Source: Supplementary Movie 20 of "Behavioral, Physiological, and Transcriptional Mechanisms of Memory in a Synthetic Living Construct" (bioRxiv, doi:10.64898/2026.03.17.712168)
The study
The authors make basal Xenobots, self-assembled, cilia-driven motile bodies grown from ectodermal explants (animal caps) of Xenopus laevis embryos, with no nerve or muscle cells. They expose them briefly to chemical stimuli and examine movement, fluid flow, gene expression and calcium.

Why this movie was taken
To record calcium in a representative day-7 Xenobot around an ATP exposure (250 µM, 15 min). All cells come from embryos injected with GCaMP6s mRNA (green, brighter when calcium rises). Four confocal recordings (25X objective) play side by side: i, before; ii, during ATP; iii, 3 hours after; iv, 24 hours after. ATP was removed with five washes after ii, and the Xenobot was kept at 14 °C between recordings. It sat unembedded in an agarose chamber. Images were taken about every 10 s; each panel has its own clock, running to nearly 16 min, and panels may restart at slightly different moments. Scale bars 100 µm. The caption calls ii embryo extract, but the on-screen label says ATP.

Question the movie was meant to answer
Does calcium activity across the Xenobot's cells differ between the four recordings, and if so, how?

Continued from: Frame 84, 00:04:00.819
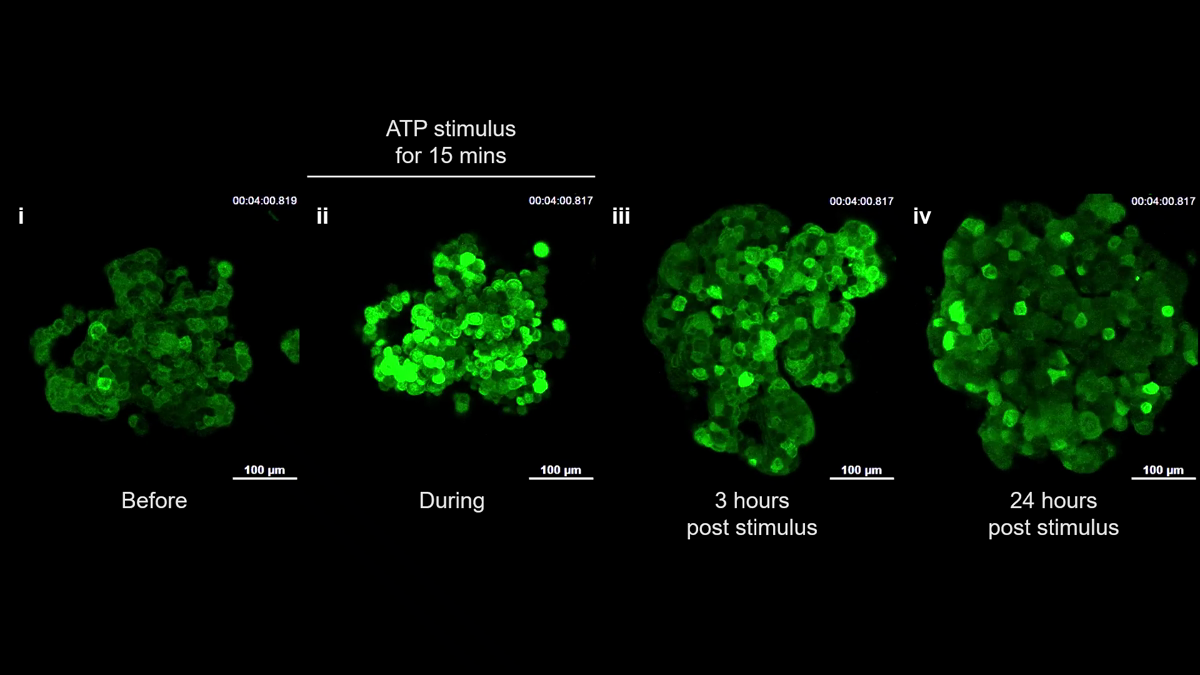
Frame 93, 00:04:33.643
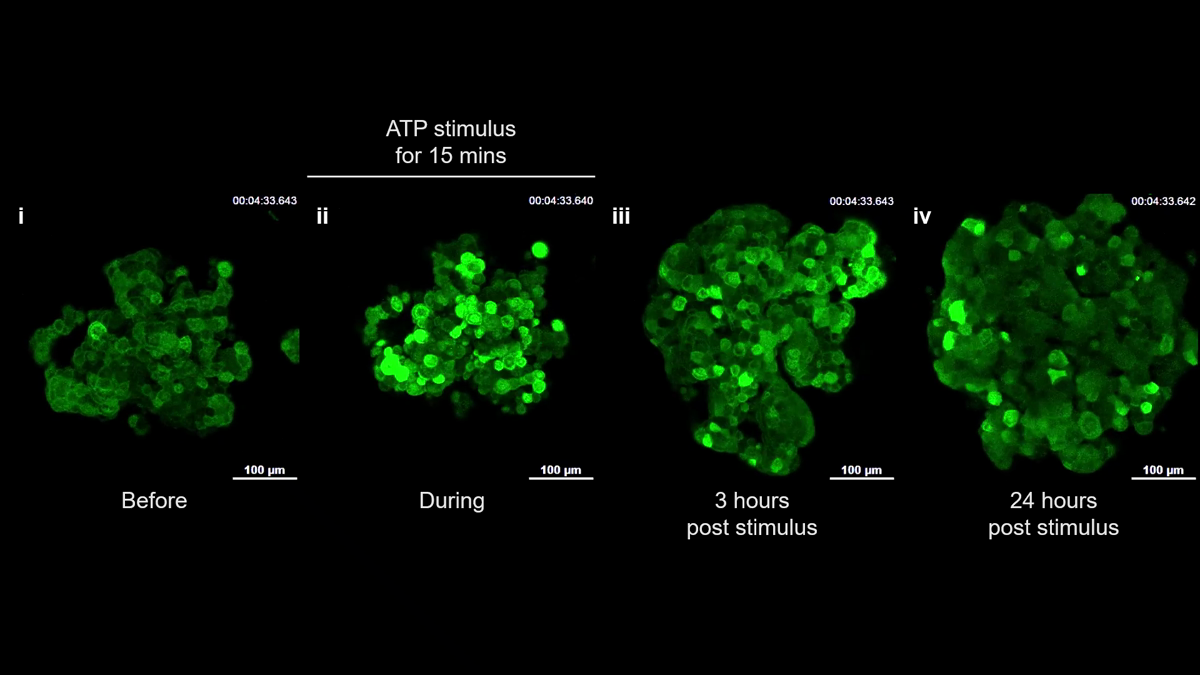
Under ATP, the broad calcium response keeps subsiding in the Xenobot, yet small groups of cells still switch on. The lower flank patch shrinks to a bright core of a few cells, and the curved row and one side of the upper lobe dim, consistent with pumps gradually outpacing calcium entry and release. Meanwhile, between 4:22 and 4:33, several adjoining cells brighten in the centre, below the upper lobe, near where cells lit up about two minutes earlier. If some are the same cells, their ER stores and receptors have recovered enough to respond again; otherwise these are late responders.

Timing differs widely: an opposite-flank cell brightens by 4:22 and fades by 4:33, and the far lower cell dims after over 30 s as a smaller neighbour brightens. The strand-tip cell stays saturated, above its already high and variable baseline, so repeated release or continued entry probably persists there.

Before ATP, the lower flaring cell has faded without recruiting neighbours. At 24 hours several bright cells fade while edge cells brighten; 3-hour changes remain local.

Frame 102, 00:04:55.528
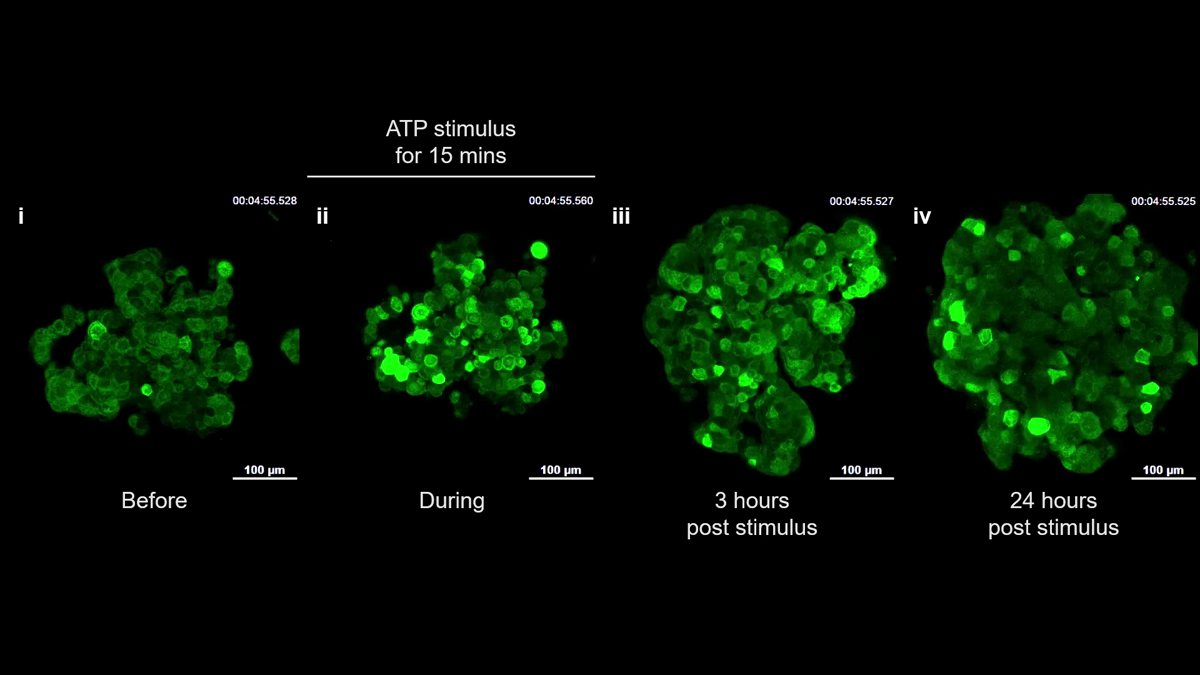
Under ATP, the cells of this Xenobot are separating into brief and sustained responders. The central group that switched on by 4:33 is already fading at 4:44 and mostly dim by 4:55, so its calcium rise lasted only tens of seconds. The upper-lobe group also fades, leaving one or two bright cells. A short release from the ER, quickly pumped back, would explain this. The lower flank core and strand-tip cell stay near saturation, probably through continued entry or repeated release, though saturation hides any oscillation.

Recruitment is now small: a few cells enlarge the bright spot on the inner flank, and one lower-central cell lights up by 4:44 and stays bright without an obvious spread.

Before ATP, a lower-flank cell brightens and fades, then the lower-central cell that flared near 3:38 fires again, so a single resting cell can repeat within about a minute. At 3 hours, several cells beside the active lobe brighten together, so activity there is not purely single-cell. At 24 hours, one large lower cell rises over two frames to saturation without clearly recruiting neighbours.

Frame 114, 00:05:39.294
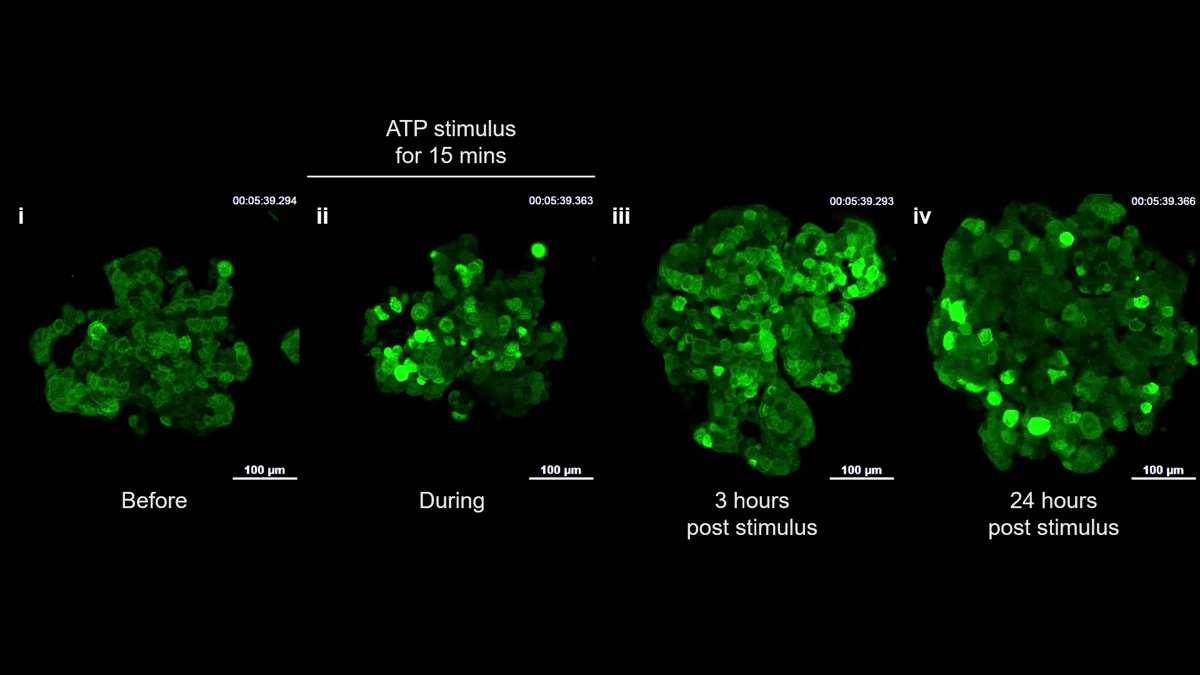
Under ATP, the shared calcium response has mostly resolved into cells recovering at their own rates. The lower flank core, too bright to separate at 4:55, opens up by 5:39, leaving one polygonal cell near saturation while its former partners dim. That core therefore held cells with different clearance or continuing entry, rather than one locked-on group. The strand-tip cell stays near saturation.

New rises are small: an upper-lobe edge cell flares by 5:28 and fades within 11 s, a neighbour of the lobe's bright pair switches on by 5:39, and cells in the curved row rise again. Stores and receptors there probably remain usable. The bright far lower cell drops from saturation within one frame, by 5:06, and a dark gap then lies in its place. That is faster than its neighbours' recovery, so it may have left the plane or been lost.

Before ATP, a lower-flank cell flares alone for tens of seconds, the same one that rose at 4:44. At 3 hours, more of the active lobe brightens and a central cell rises. At 24 hours, scattered cells flare while the large lower cell stays saturated, so that rise is sustained.

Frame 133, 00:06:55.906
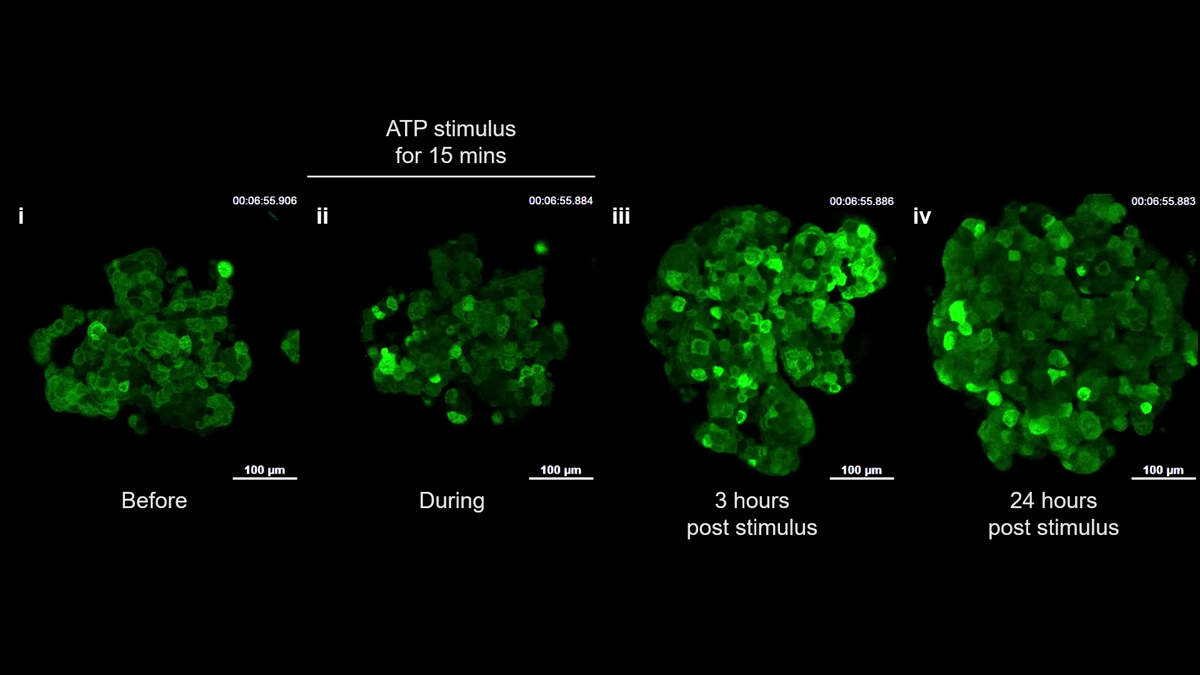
Under ATP, calcium falls across most of the Xenobot, while cells in the quietest region begin to respond. The upper-lobe pair fades by 6:01 and the bright inner-flank cell is mostly dim by 6:55, so pumps now appear to outpace entry and release even there. The lower flank is not simply recovering: as one polygonal cell dims, a larger neighbour saturates by 6:12, then falls by 6:55, its interior visible again. By 6:55 several adjoining cells in the far lower region, dim until now, brighten together. Delayed ATP access or a signal passed between neighbours could explain this, though a small focus change is possible.

The strand-tip cell comes off saturation near 6:44 and returns to a fluctuating signal like the one it had before ATP.

Before ATP, one flank cell flares at 6:12 and fades by 6:34. As it fades, the lower-flank cell seen at 4:44 and 5:17 fires a third time, so a few resting cells fire again and again. At 3 hours, a few lower-central cells brighten. At 24 hours, the saturated lower cell dips at 6:12, saturates again at 6:23 and subsides by 6:44, so its calcium stayed high for about two minutes, with a second release before recovery.

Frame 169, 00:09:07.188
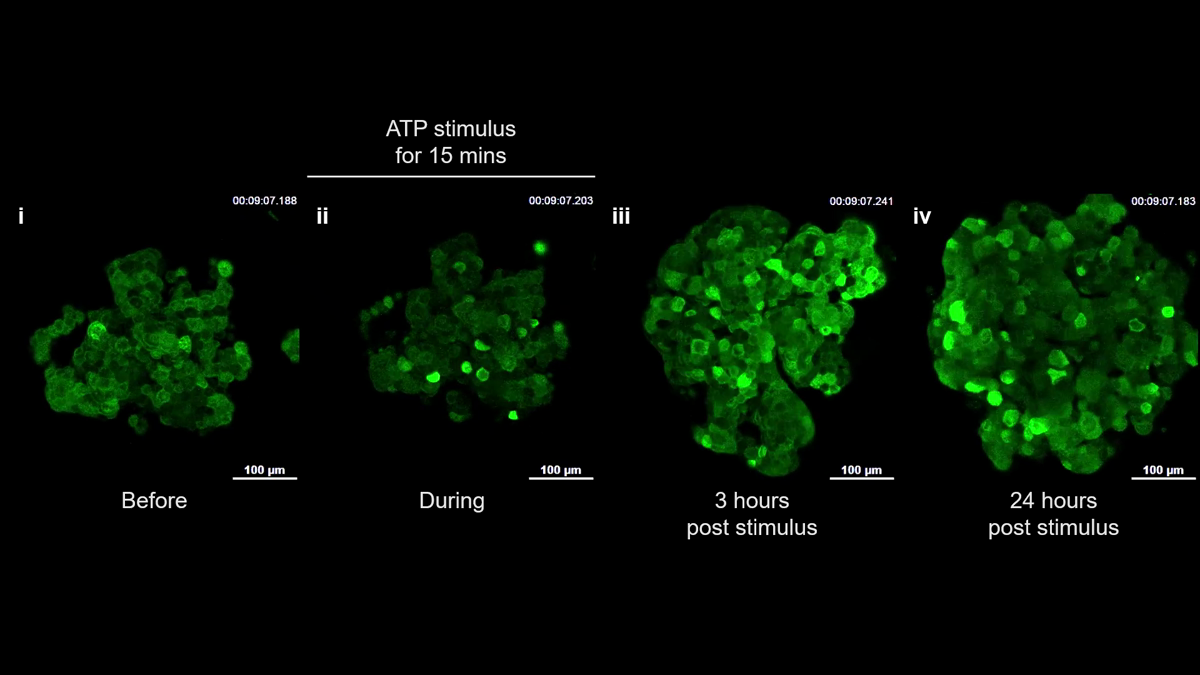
Under ATP, the joined-up calcium response has given way to sparse, mostly single-cell firing in the Xenobot. The lower flank is down to a few bright cells by 7:17 and is mostly dim by 9:07, and the late far-lower group also fades, so its rise was transient. Cells in the curved row brighten again around 7:39, then dim by 8:23. From 7:50 onward, lower-central cells become very bright in turn, with little sign of neighbours joining. One of them lies where a cell flared repeatedly before ATP, so ATP probably adds to the firing of cells that are already excitable.

These cells can therefore still release or admit calcium, but the signal no longer spreads far. Receptor desensitization, partly emptied ER stores or breakdown of ATP by surface enzymes could each weaken that spread; the movie cannot separate them.

Before ATP, the bright strand-tip cell fades and two lower-flank cells about 30 µm apart flare in the same frame at 8:01, another brief local pair. At 3 hours, lobe cells brighten in turn, while a lower-central cell saturates by 8:01 and remains bright for over a minute. At 24 hours, one cell flares near 8:23 and the large lower cell fires again with a small neighbour, so its store had refilled in about 90 s.

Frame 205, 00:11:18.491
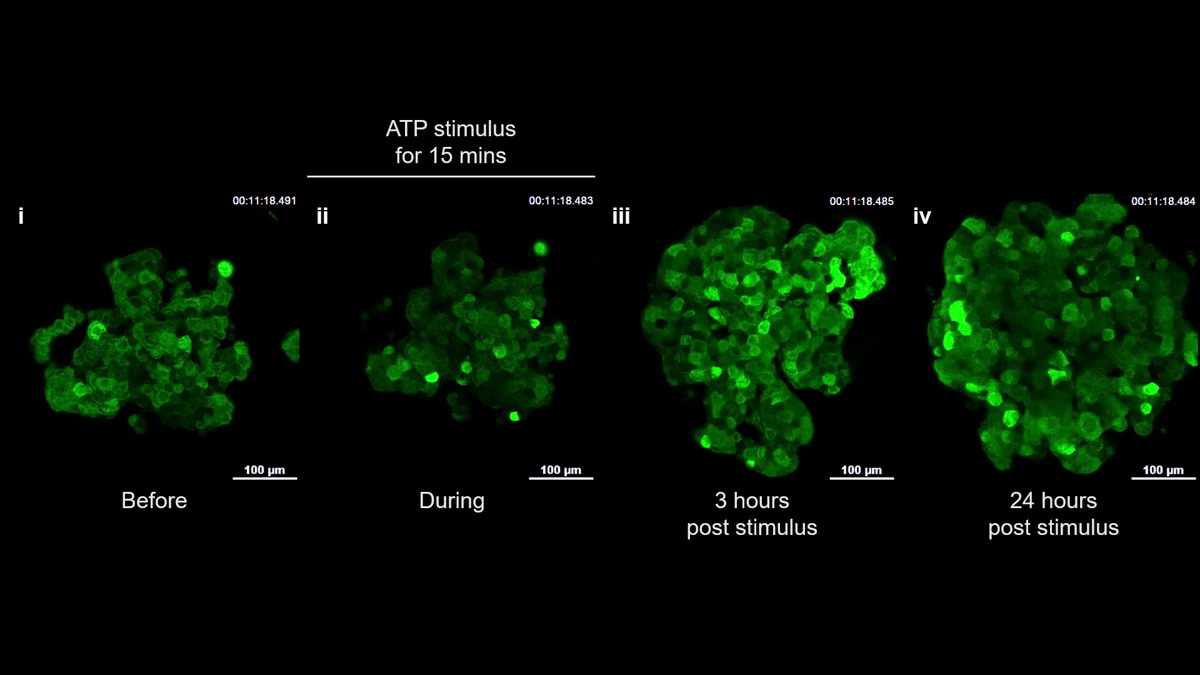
At 3 hours, the washed Xenobot still shows calcium rises in many cells, with the clearest small group in its active lobe. There an inner group of a few cells saturates together by 10:45–10:56 and is partly dimmed by 11:18, while the outer edge, bright in places from the start, brightens a little from 10:12. Such a group suggests coupling through IP3 or released ATP, or a shared high excitability, rather than ATP left over after the washes. But over the whole body, neighbouring cells rise together no more often than they did before ATP. The lower-central cell that I called persistent fades by 10:12, rises again at 10:34 and fades once more, so its store refills within tens of seconds.

Under ATP, the body is nearly quiet at 9:50. A central cell then flares, and several opposite-flank cells light up at 10:34 but fade by 10:56. A lower-flank cell rises again by 11:18, so cells there still respond, though clusters stay small.

Before ATP, a lower-flank cell flares alone at 10:34. At 24 hours, the large lower cell returns to saturation by 10:12 and fades by 10:34 while other edge cells rise.

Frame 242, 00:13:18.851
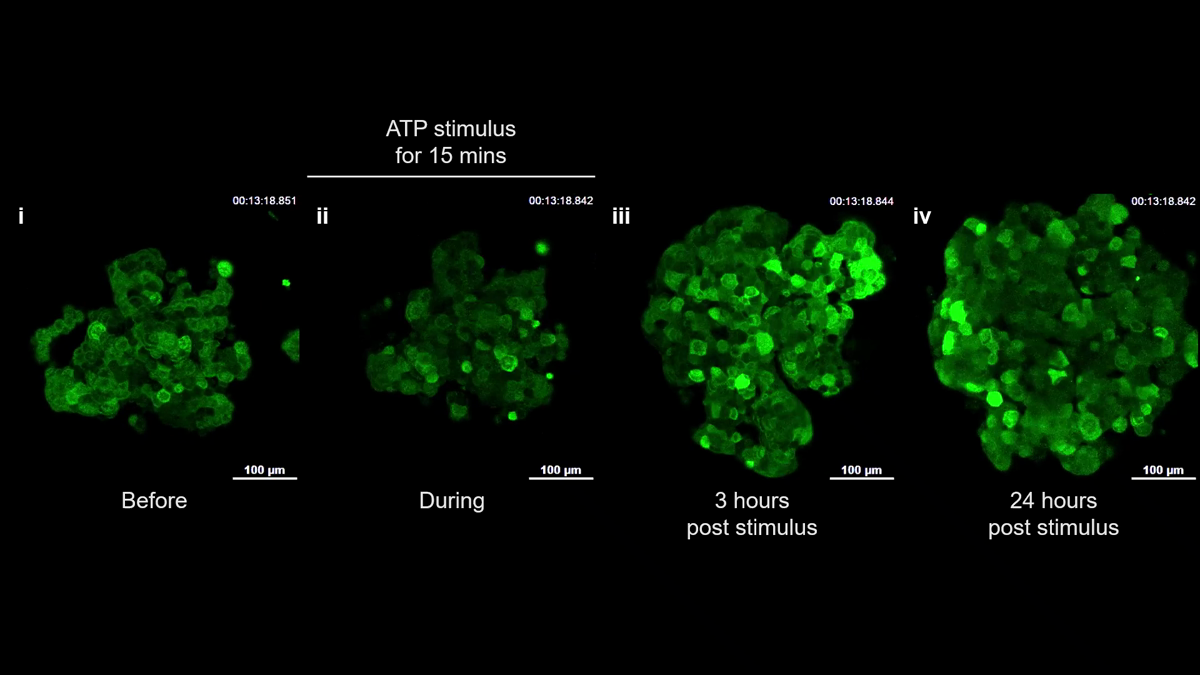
At 3 hours, the washed Xenobot keeps calcium high in its active lobe, where the outer edge now becomes more strongly and more widely bright than in the first ten minutes, from about 12:24 to a peak near 13:07. It wavers rather than rising steadily, which points to repeated release in several cells, though saturation hides part of it. The inner group rises once more around 11:29 and has dimmed by 13:18. Toward the lobe's base, one cell brightens by 12:35 and another by 13:07, without a clear front.

Elsewhere, a large central cell, which has risen several times before, climbs gradually from 12:02 to a peak near 12:35, then partly falls, slower than the one-frame recruitments under ATP. A lower-central cell saturates by 12:13 and stays bright for over a minute, so single cells can sustain calcium as well.

Under ATP, activity remains sparse: an upper-lobe cell flares at 12:13, and two lower-central cells about 25 µm apart fire one after the other at 12:24 and 12:35, while the lower-flank responder fades.

Before ATP, isolated flank cells flare, and two neighbouring lower-central cells light up together from 12:56 to 13:18. At 24 hours, one flank patch stays bright and a lower-edge group brightens near 13:07, then dims within 11 s.

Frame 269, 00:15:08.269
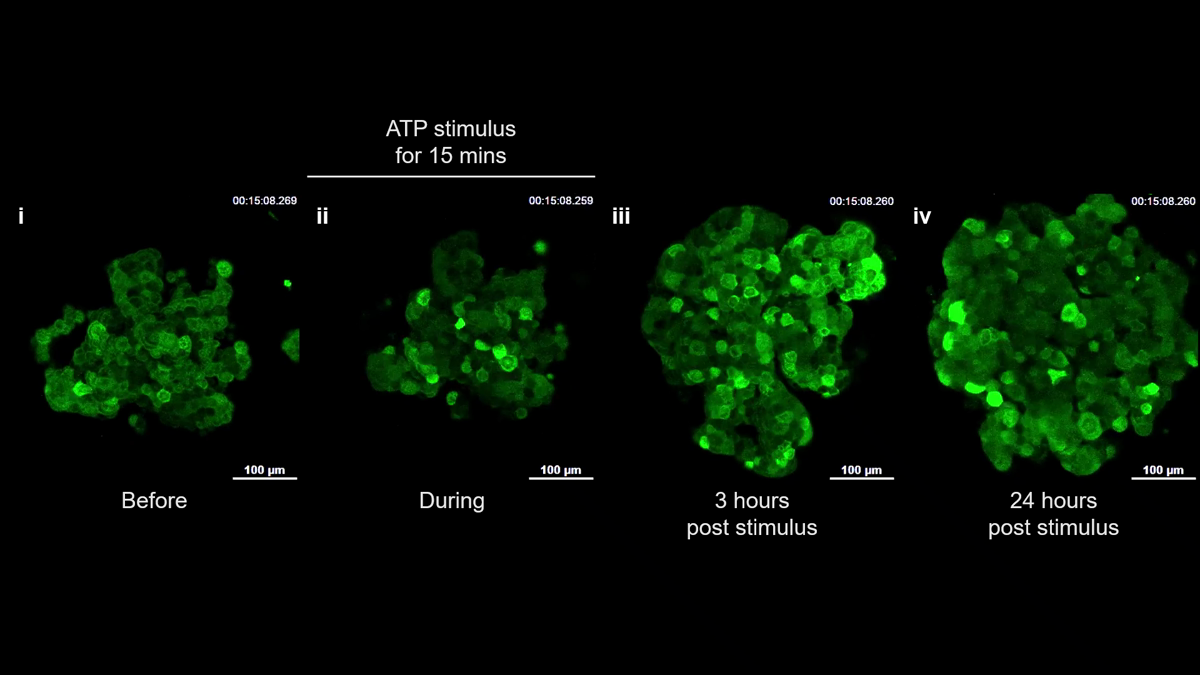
At 3 hours, the washed Xenobot still combines sustained calcium in its active lobe with brief single-cell rises elsewhere. The outer edge stays raised to the end and adds a saturated cell at its lower margin by 14:35, so entry or repeated release probably continues there, although the lobe as a whole falls back toward its opening level by 15:08. A cell beside the lobe flares at 14:13 and is gone by 14:35. A rounded central cell saturates by 14:35 and dims by 15:08, fast enough to suggest working pumps. The large central cell rises again around 14:02 along with a small neighbour, then fades, which suggests repeated release and perhaps local coupling.

Near the end of the ATP exposure, cells still respond. Several lower-flank cells and one near the centre light up at 13:40, and most fade by 14:02. The lower-central cell that was active before ATP fires at 13:40 and again from 14:02 to 14:46. By 15:08 other central and flank cells, including two neighbours, are bright. Responsiveness therefore persists, but no broad spread returns.

Before ATP, a lower-flank cell and later an upper cell flare alone. At 24 hours, the flank patch partly dims while a central pair brightens.

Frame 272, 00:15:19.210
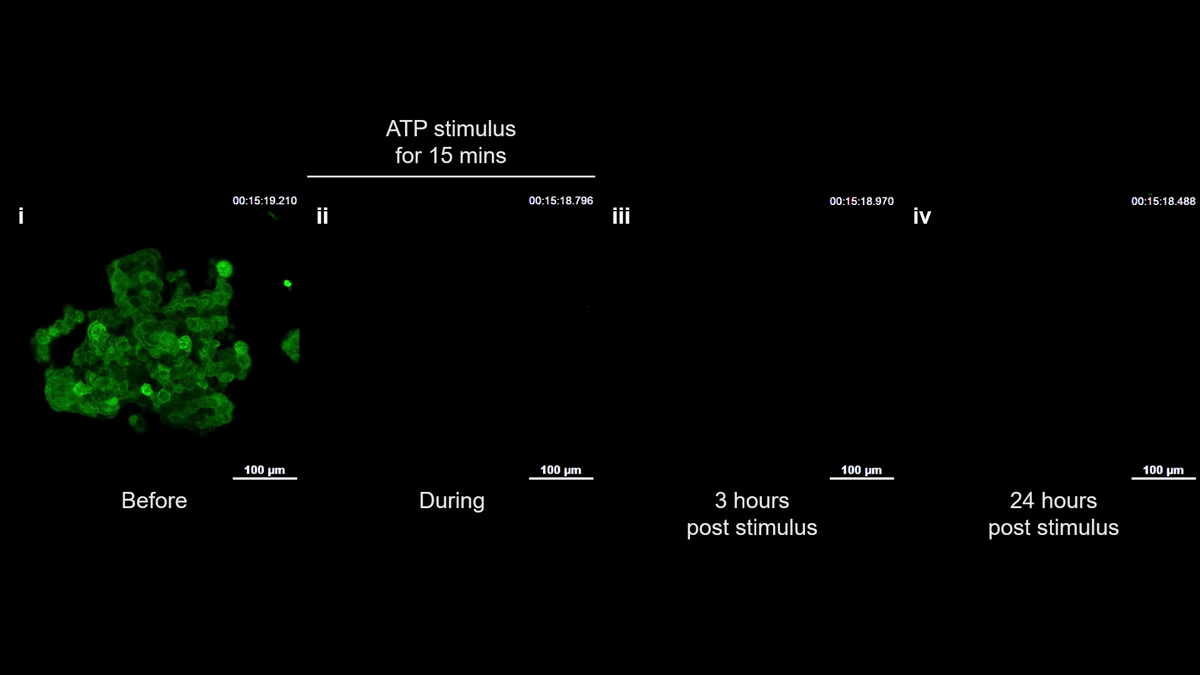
Before ATP, the Xenobot still shows only small, local calcium rises: within 11 s one lower-central cell brightens about 25 µm from a neighbour that was bright a moment ago and is now dimming, while a bright lower-flank cell partly dims. That is ordinary spontaneous release and clearance.

The other three recordings go black together, which is almost certainly missing image data rather than biology. Even cells with low calcium kept a dim GCaMP signal until now, and no calcium fall or cell death would erase every cell in three separate recordings within one frame.

Up to 15:08, then, calcium activity differed between the recordings. Before ATP, single cells and a few neighbour pairs flared briefly. Under ATP, recruitment spread for about three minutes; the later firing was local, yet in the last five minutes still about four times as frequent per area as before. At 3 hours rises were about five times as frequent as before, over the whole body as well as in the bright lobe, and at 24 hours about three times. This fits a lasting change in excitability, but one Xenobot without a time-matched, washed, untreated control cannot exclude effects of handling, ageing, focus or changing reporter level.

